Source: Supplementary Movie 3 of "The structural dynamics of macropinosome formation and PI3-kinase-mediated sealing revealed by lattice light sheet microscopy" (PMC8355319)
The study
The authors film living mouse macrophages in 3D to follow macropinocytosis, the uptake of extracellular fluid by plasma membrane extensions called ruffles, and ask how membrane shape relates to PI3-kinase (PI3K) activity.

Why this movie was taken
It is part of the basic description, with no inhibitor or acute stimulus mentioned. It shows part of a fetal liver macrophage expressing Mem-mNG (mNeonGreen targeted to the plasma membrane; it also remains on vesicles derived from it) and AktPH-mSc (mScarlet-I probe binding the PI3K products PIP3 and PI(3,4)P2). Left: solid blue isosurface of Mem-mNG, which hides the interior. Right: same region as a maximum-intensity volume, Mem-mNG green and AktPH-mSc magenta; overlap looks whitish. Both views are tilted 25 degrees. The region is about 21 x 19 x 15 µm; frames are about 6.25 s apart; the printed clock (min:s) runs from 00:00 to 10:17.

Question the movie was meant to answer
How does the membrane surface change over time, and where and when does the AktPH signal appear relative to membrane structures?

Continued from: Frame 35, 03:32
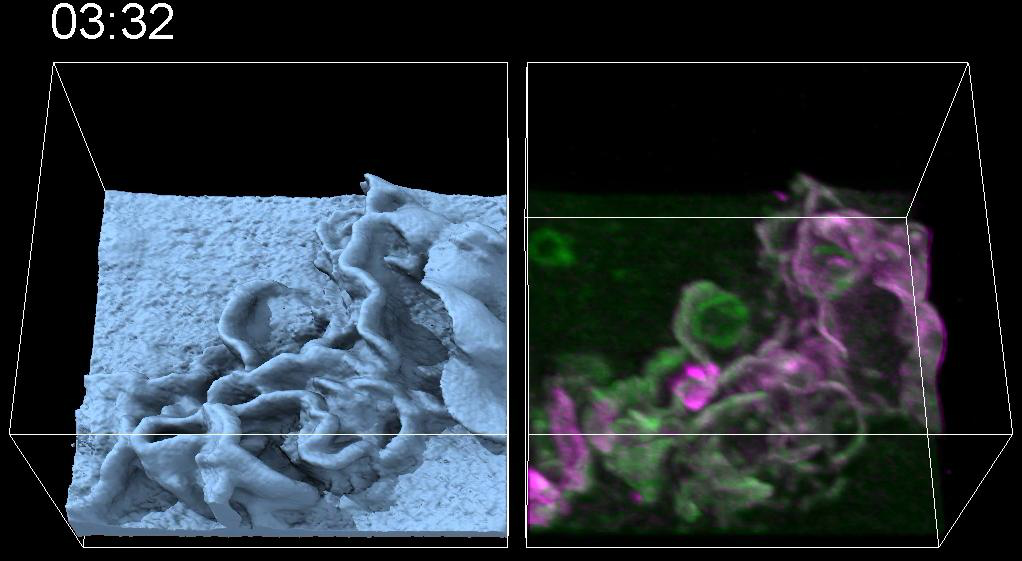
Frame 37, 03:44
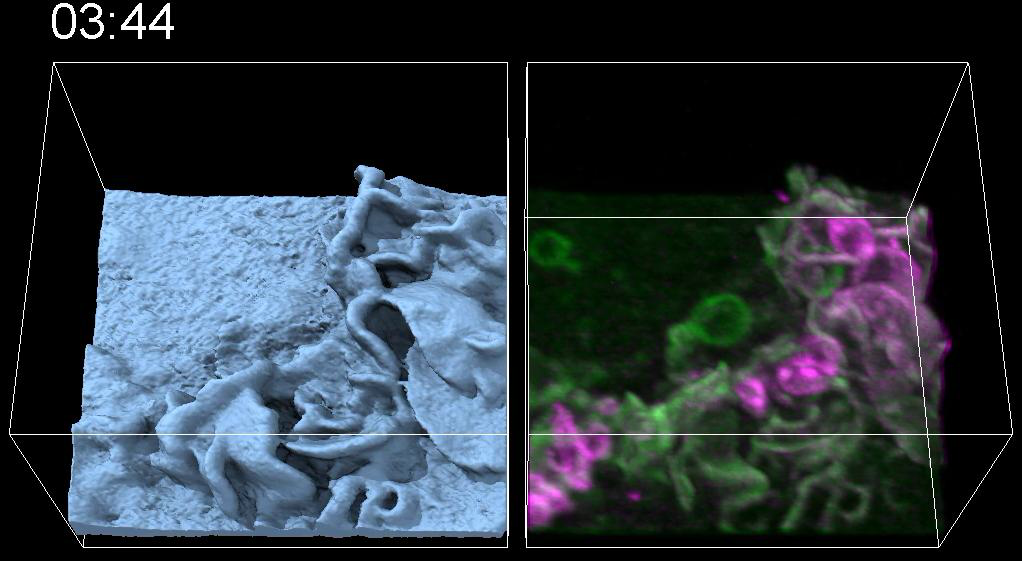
The macrophage is clearing PI3K products from the hub while raising new peaks along the ruffle network towards the back. The hub ring keeps its place at 03:38, still ring-like, but loses most of its strong AktPH there and is only a faint patch by 03:44, under overlying folds. The first macropinosome of the movie lost its AktPH about as fast, so rapid lipid turnover on a sealed compartment fits, although a transient fold remains possible. Over the same interval, patches farther along the connecting ridge strengthen into a compact body and a larger, ring-like cluster by 03:44. These may be new cups or compartments, but overlying folds hide whether they are sealed.

At the back, the broad AktPH-positive sheet sweeps inward to meet the sinuous wall, leaving a smaller, still open pocket between them. An intense rounded AktPH outline appears farther back among the folds, possibly a forming macropinosome.

The circular ruffle's basin crumples into folds, and small curled ruffles rise on the lamella, both with little AktPH. The ruffle beside the central macropinosome flattens, while that vesicle stays round and unlabelled.

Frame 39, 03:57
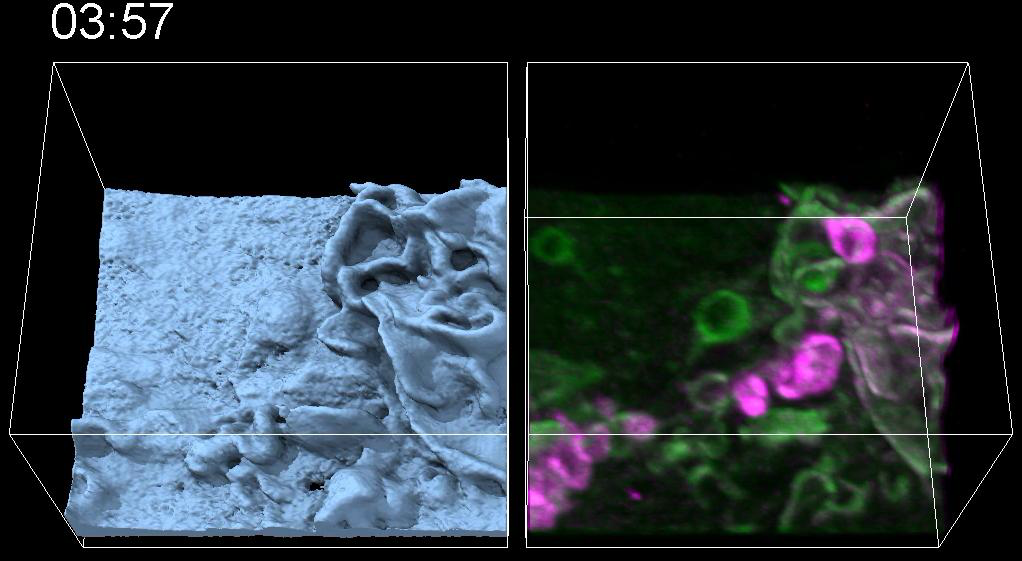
The macrophage's second burst is collapsing, and it has very probably left new macropinosomes behind. The front ruffles sink by 03:50 and are mostly low folds by 03:57, probably as their actin is disassembled. Yet the compact AktPH bodies along the former connecting ridge do not merely persist: they intensify as the folds fall, and by 03:57 the strongly labelled area of each has about doubled, with a clear rim around a dimmer lumen in the larger. Rising signal under disappearing folds favours enclosed compartments over stacked membrane, and means that PI3K products peak late, when the cups are very probably shut. The rear AktPH outline likewise sharpens into a bright ring at 03:50–03:57, though ruffles still cover it.

AktPH fades across the broad rear sheet at the same time, so PI3K products gather locally rather than everywhere. The pocket beside that sheet narrows and disappears beneath a lowered flap; closure and collapse both fit. Other rear hollows remain open.

A small, weakly labelled ring becomes visible at the former hub from 03:50, within about half a micrometre of the ring seen at 03:32. It is probably that compartment after rapid lipid loss, which strengthens its reading as a macropinosome. The older central macropinosome again raises a dome, still without AktPH.

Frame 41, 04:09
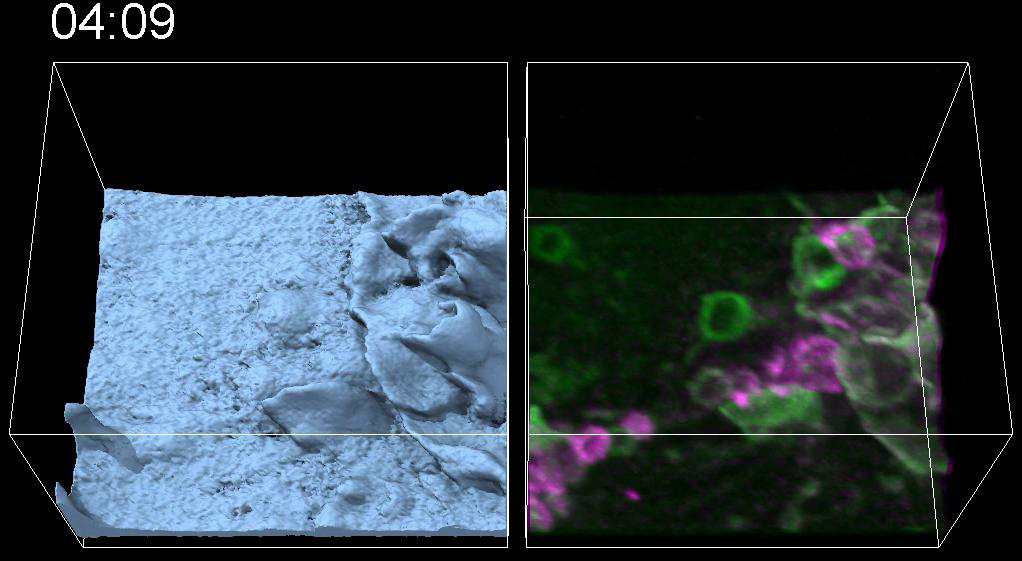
The macrophage is clearing PI3K products from its newest compartments as the second burst winds down. By 04:03 most front ruffles have flattened, leaving the larger AktPH body beneath nearly smooth membrane, which strengthens the case that it is internal. Its AktPH drops sharply by 04:09, about 12 seconds after the peak, while its ring remains visible; the smaller body turns into a weak ring with a few bright spots, and the rear ring also fades. At the outer edge the chain resolves into separate rings, and they too lose AktPH, though several stay clearly labelled. So steep a fall straight after a rise, with Mem-mNG outlines kept, points to lipid turnover rather than bleaching. The ring near the former hub persists with little AktPH, supporting a real vesicle.

One broad flap keeps growing with little AktPH, so not all protrusion has stopped. At the back, folds settle and wide hollows narrow to slits. A flap extends over the broad sheet by 04:09, where a large rounded outline appears with only weak AktPH: perhaps a cup closing, though sealing is not visible. The older rear macropinosome stands out again, still unlabelled.

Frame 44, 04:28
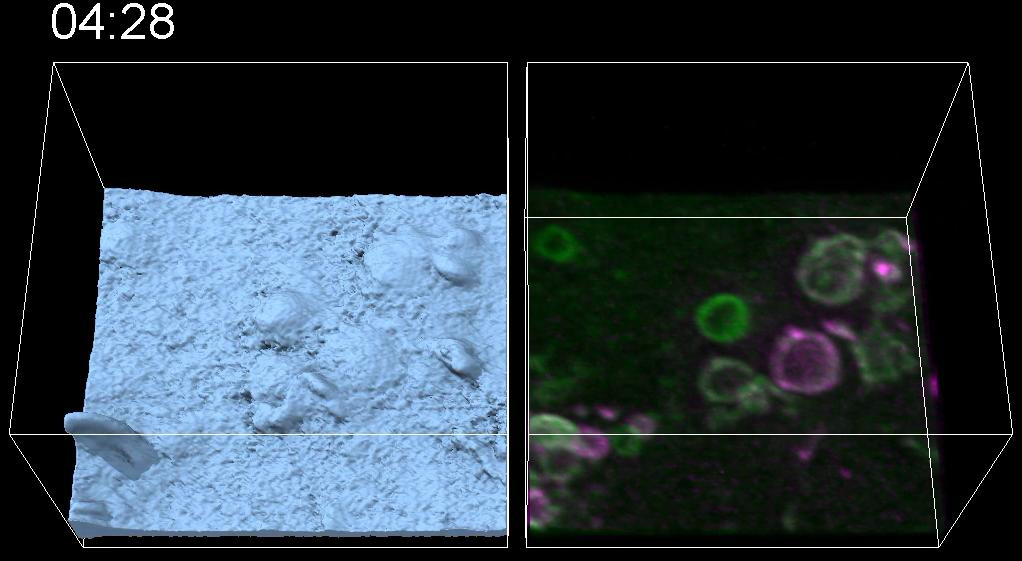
The macrophage ends its second burst by withdrawing nearly all its ruffles, probably through actin disassembly, and a cluster of macropinosomes remains. The rear sheets shrink to isolated folds by 04:22, and by 04:28 smooth domes cover several round vesicles. The larger AktPH body on the former connecting ridge changes from an angular outline into a big, round ring, which fits a sealed vesicle relaxing. After its steep fall, its AktPH levels off, so it keeps a weaker but clear coat of PI3K products. Small labelled bodies touching it become bumps on its rim by 04:15–04:22 and have nearly vanished by 04:28, so it probably grew by fusing with them. The separate smaller body instead survives as a weakly labelled ring against the one near the former hub; by 04:28 that ring is a larger oval and the small one is hard to separate from it, suggesting a second fusion.

At the rear, the AktPH ring lies against the older unlabelled macropinosome at 04:15; by 04:22 one larger, weakly labelled outline replaces both. Fusion, with the lipids diluted or degraded, is likely, though projection could hide separate vesicles.

The flap poor in AktPH folds away by 04:28. The suspected rear cup leaves only an irregular, weakly labelled outline, so its closure is unproven.

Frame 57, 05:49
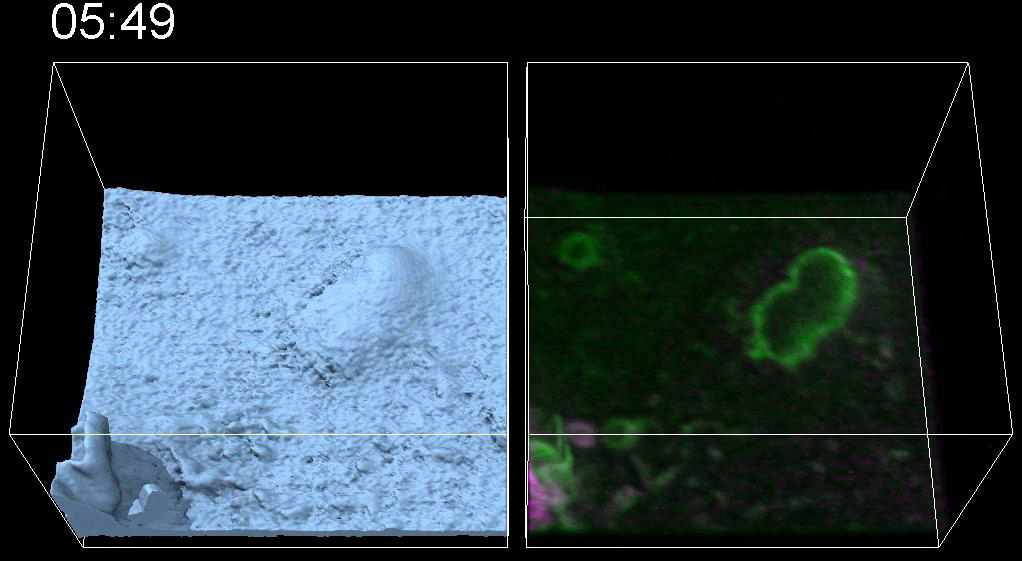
The macrophage is consolidating the macropinosomes from its second burst into one large compartment while clearing their PI3K products. AktPH on the big ring declines steadily while its Mem-mNG stays: by 04:53, before any of these mergers, it has lost nearly half its AktPH, by 05:12 about 60%, and little remains by 05:30. Loss before contact, with strong AktPH at an active ruffle elsewhere, points to lipid turnover rather than dilution or bleaching alone.

The mergers follow in sequence, the first while the big ring is still labelled. The weakly labelled ring near the former hub touches it at 04:53 and shares one tear-drop outline with it by 04:59. The older central macropinosome joins by 05:24 and the rear one by 05:36. Overlap alone is unlikely: the separate outlines give way to one bilobed contour, and the surface domes merge above it. Its waist is still visible at 05:49, so it has not fully relaxed. The suspected rear cup shrinks away without leaving a clear vesicle.

Far from these vesicles, the cell raises a ruffle that curls over a hollow by 04:53 and keeps reshaping. From 05:24 AktPH becomes intense in patches there, one of them a small ring that fades by 05:49, perhaps another nascent macropinosome. PI3K signalling remains local.

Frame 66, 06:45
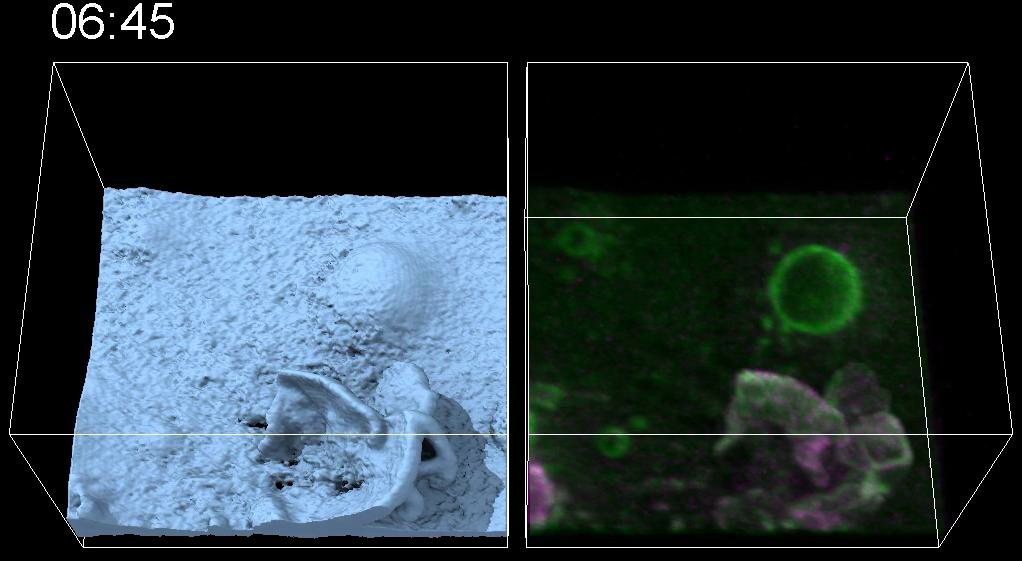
The macrophage finishes the merger and then launches a third ruffling burst beside the product. The bilobed compartment keeps its waist until 06:08, becomes pear-shaped at 06:14 and is nearly spherical from 06:26. This is what membrane tension and fluid pressure would produce in one continuous lumen, so it strongly supports true fusion. Small Mem-mNG bumps stud its rim as it rounds, and spots lie just outside it by 06:45; these could be buds or tubules removing excess membrane, or small vesicles docking. It stays free of obvious AktPH.

Between this vesicle and the outer edge, the smooth surface roughens at 06:08 and sprouts short crossing ridges at 06:14. By 06:39 tall, curved sheets surround open hollows, probably driven by actin assembly. AktPH is faint on the first ridges, then spreads over the sheets and concentrates near their bases while the hollows remain open, repeating the second burst's order.

The distant ruffle collapses by 06:08, leaving an intense AktPH body that persists, possibly a new macropinosome, though the region's boundary cuts it off.

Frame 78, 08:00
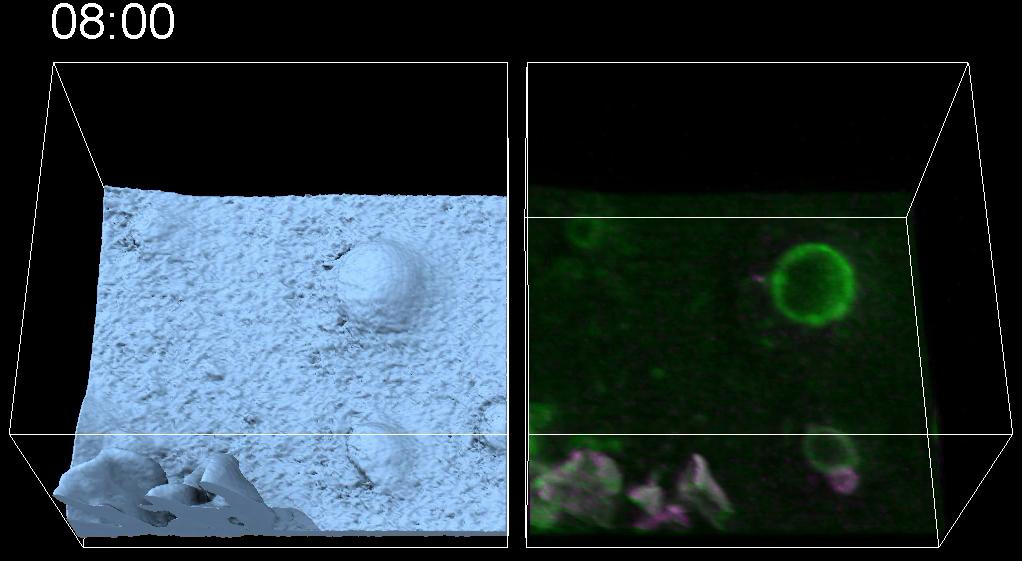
The macrophage completes its third burst and very probably leaves several small macropinosomes, which begin to fuse. Its ruffles lengthen into connected walls by 07:10, then the largest folds over toward the outer edge as a canopy at 07:23. Low in the ruffle's base, AktPH has already condensed into compact bodies, and from 07:04 to 07:16 at least one is a clear ring around a dim lumen. The hollows above are still open, but these rings sit beneath the tall sheets, so they are probably small compartments already enclosed at the base while the canopy itself stays open. The sheets collapse by 07:35 and are gone by 07:48, probably through actin disassembly.

Three small rounded compartments remain in contact at 07:48. Two have little AktPH and the third is strongly labelled, so PI3K products appear to clear at different rates even in neighbouring vesicles of similar age. By 08:00 the two weakly labelled ones are replaced by one larger oval under a smooth dome, probably by fusion, with the labelled one still beside it.

The large fused macropinosome loses its rim bumps and about a tenth of its diameter between 06:45 and 08:00, consistent with removal of membrane and fluid, though no budding is resolved.

The distant AktPH body is no longer distinct by 07:35, so it remains unproven as a macropinosome. Near it, new AktPH-positive ruffles rise along the outer edge and grow by 08:00, beginning another burst.

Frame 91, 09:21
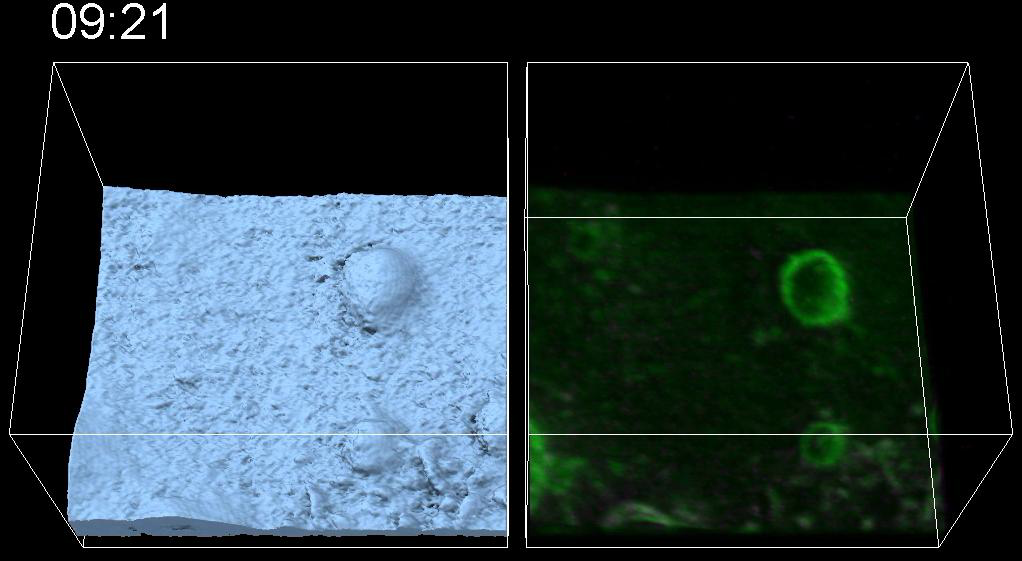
The macrophage ends its latest edge burst quickly, then begins roughening its surface again, while its stored macropinosomes shrink. The AktPH-positive edge ruffles join into a network of sheets and hollows by 08:12, then collapse to flat membrane by 08:44, probably through actin loss. An intense AktPH streak outlasts the sheets but dwindles to a small spot by 08:56. No round vesicle is visible, so uptake here is unproven, although the region's boundary cuts the site off.

The small labelled compartment dims at 08:06 and is gone by 08:12, membrane and all, as its larger neighbour becomes round. Fusion is the likeliest reading, though movement could also hide it. The remaining vesicle loses its weak AktPH and shrinks, consistent with maturation.

The large fused macropinosome loses more than a tenth of its diameter over this interval, roughly a third of its volume. From 08:25 its smooth rim becomes bumpy and angular, and a short Mem-mNG stub projects from one side, changing from frame to frame. Loss of fluid would leave such spare membrane; in macrophages, Na+ and Cl- efflux drives osmotic shrinkage that crenates the membrane and allows tubules to form (PMC9630563).

By 09:21 short ridges with weak, patchy AktPH have risen beside the smaller vesicle, again starting low in lipid signal.

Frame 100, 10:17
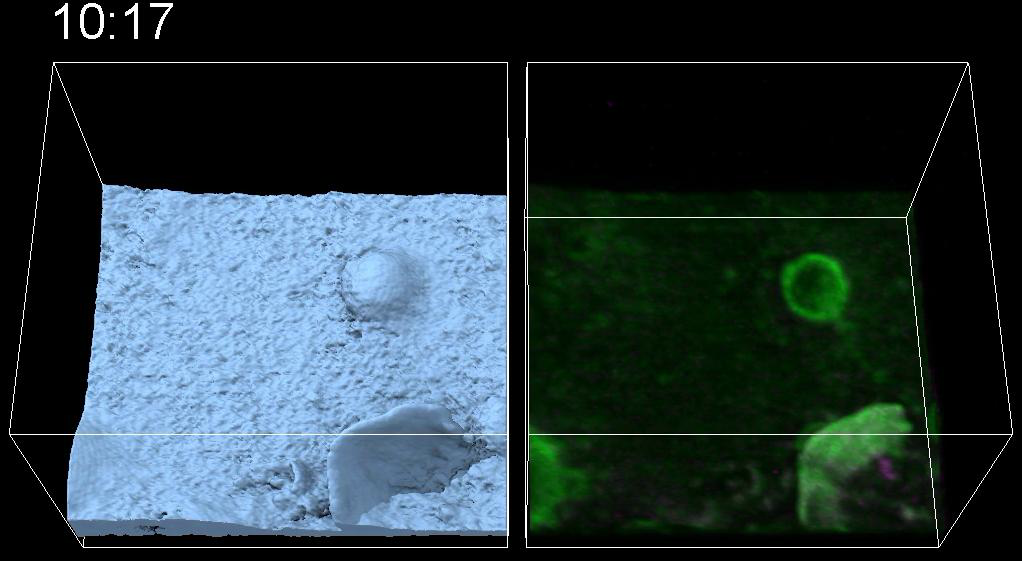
The macrophage gathers its roughened surface into one large, cup-like ruffle. Short ridges beside the smaller macropinosome consolidate by 09:40; a rounded sheet rises at 09:46, becomes a tall curved wall by 09:59, then grows little more. Actin assembly probably drives this fast phase. AktPH is weak as the sheet rises, but by 09:59 a compact patch lies within the hollow, near the base; it is brightest at 10:05 and weaker but present at 10:17, while the wall carries more diffuse signal. PI3K products again concentrate in an open structure after protrusion has begun, though this patch is far dimmer than the compact bodies of the second burst; the movie ends before closure or collapse. New small ridges beside it show faint AktPH.

The large fused macropinosome extends its side stub into a thin Mem-mNG tail, longest at about 09:53–10:05 and fading by 10:17, as its bumpy rim becomes smoother and the vesicle shrinks a little further. This favours tubulation removing excess membrane, though scission is not resolved. It remains AktPH-free. The smaller vesicle is last seen at about 10:05, after which the ruffle overlies it, so its loss cannot be inferred.

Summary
The macrophage drinks by raising actin-driven ruffles that fold or join into cups, then retaining some of the enclosed fluid in macropinosomes. It worked in bursts. In the first, a pocket on a ruffled lamella shut by 00:24, became an AktPH-lined ring by 00:49 and rounded into a domed vesicle by 01:27; a large overhanging sheet beside it collapsed, adding little or nothing to older vesicles that fused there. A second burst began at 02:29, joined into a branching network by 03:00–03:19 and collapsed by 04:28, leaving a cluster of rounded compartments. The largest lost its AktPH gradually and merged with its neighbours between 04:59 and 05:36, rounding by 06:26. A third burst (06:14–07:48) probably left three small vesicles, which then fused. An edge burst around 08:00–08:44 left none visible, and by 09:59 a cup-like wall had risen, still open at 10:17. Many ruffles simply collapsed. Known PI3K functions suggest that its lipids help cups close, but this movie, with no PI3K manipulation, cannot test that.

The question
The movie largely answers this. The surface cycles from smooth membrane through ridges, connected sheets and hollows back to smooth membrane over domes (02:17–04:28; 06:08–07:48). AktPH appears in two phases. It is weak on the first ridges and moderate on folds, hubs and open hollows (00:12; 02:48–03:13). It then becomes far stronger on compact bodies at the bases of ruffles, after a mouth has visibly shut or been covered: the first pocket shut by 00:24 and its AktPH peaked at 00:49; holes under the hub were lost by 03:13 and AktPH peaked there at 03:25; other bodies peaked at 03:50–03:57 as the folds above them fell. The strong phase fades within roughly 10–30 seconds while Mem-mNG outlines remain (00:49–01:14; 03:25–03:44; 03:57–04:09), though a weaker coat can last about a minute longer. Large sheets with little AktPH mostly collapsed. In macrophages given M-CSF, AktPH also peaked after ruffle closure, before or during cup closure (PMC4310286). Here final sealing is not directly visible and folds overlap in projection, so a peak just after scission is likely rather than proven.

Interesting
1. Ruffling comes in separated bursts (about 02:29, 06:14 and 08:00), and ridges erupt nearly together. This could reflect an excitable actin–signalling circuit with a recovery period. The bursts are clear, the mechanism a guess. Longer recordings of whole cells with Rac and actin reporters, with and without PI3K inhibition, would test it.

2. The large macropinosome loses nearly half its AktPH before its first merger with a weakly labelled neighbour (04:59) and almost all before the last (05:36), and a labelled ring probably fused earlier (04:15–04:22). Complete lipid loss is therefore not required for fusion, though partial loss might favour it. The final vesicle is about as large as its four parents' volumes predict, so I am confident of fusion but unsure of the link. Distinct fluid dyes for content mixing, Rab5 and PI3P probes, and blocking lipid phosphatases would test it.

3. The fused vesicle loses about a third of its diameter from 06:26 to 10:17, roughly two-thirds of its volume. It turns bumpy from 08:25 and extends a side tail that is longest near 10:00. Water loss followed by tubular membrane removal, as described in macrophages (PMC9630563), would explain this; I am moderately sure of tubulation, not of scission. Measuring volume and area while imaging sorting nexins, and blocking ion efflux or PIKfyve, would test it.

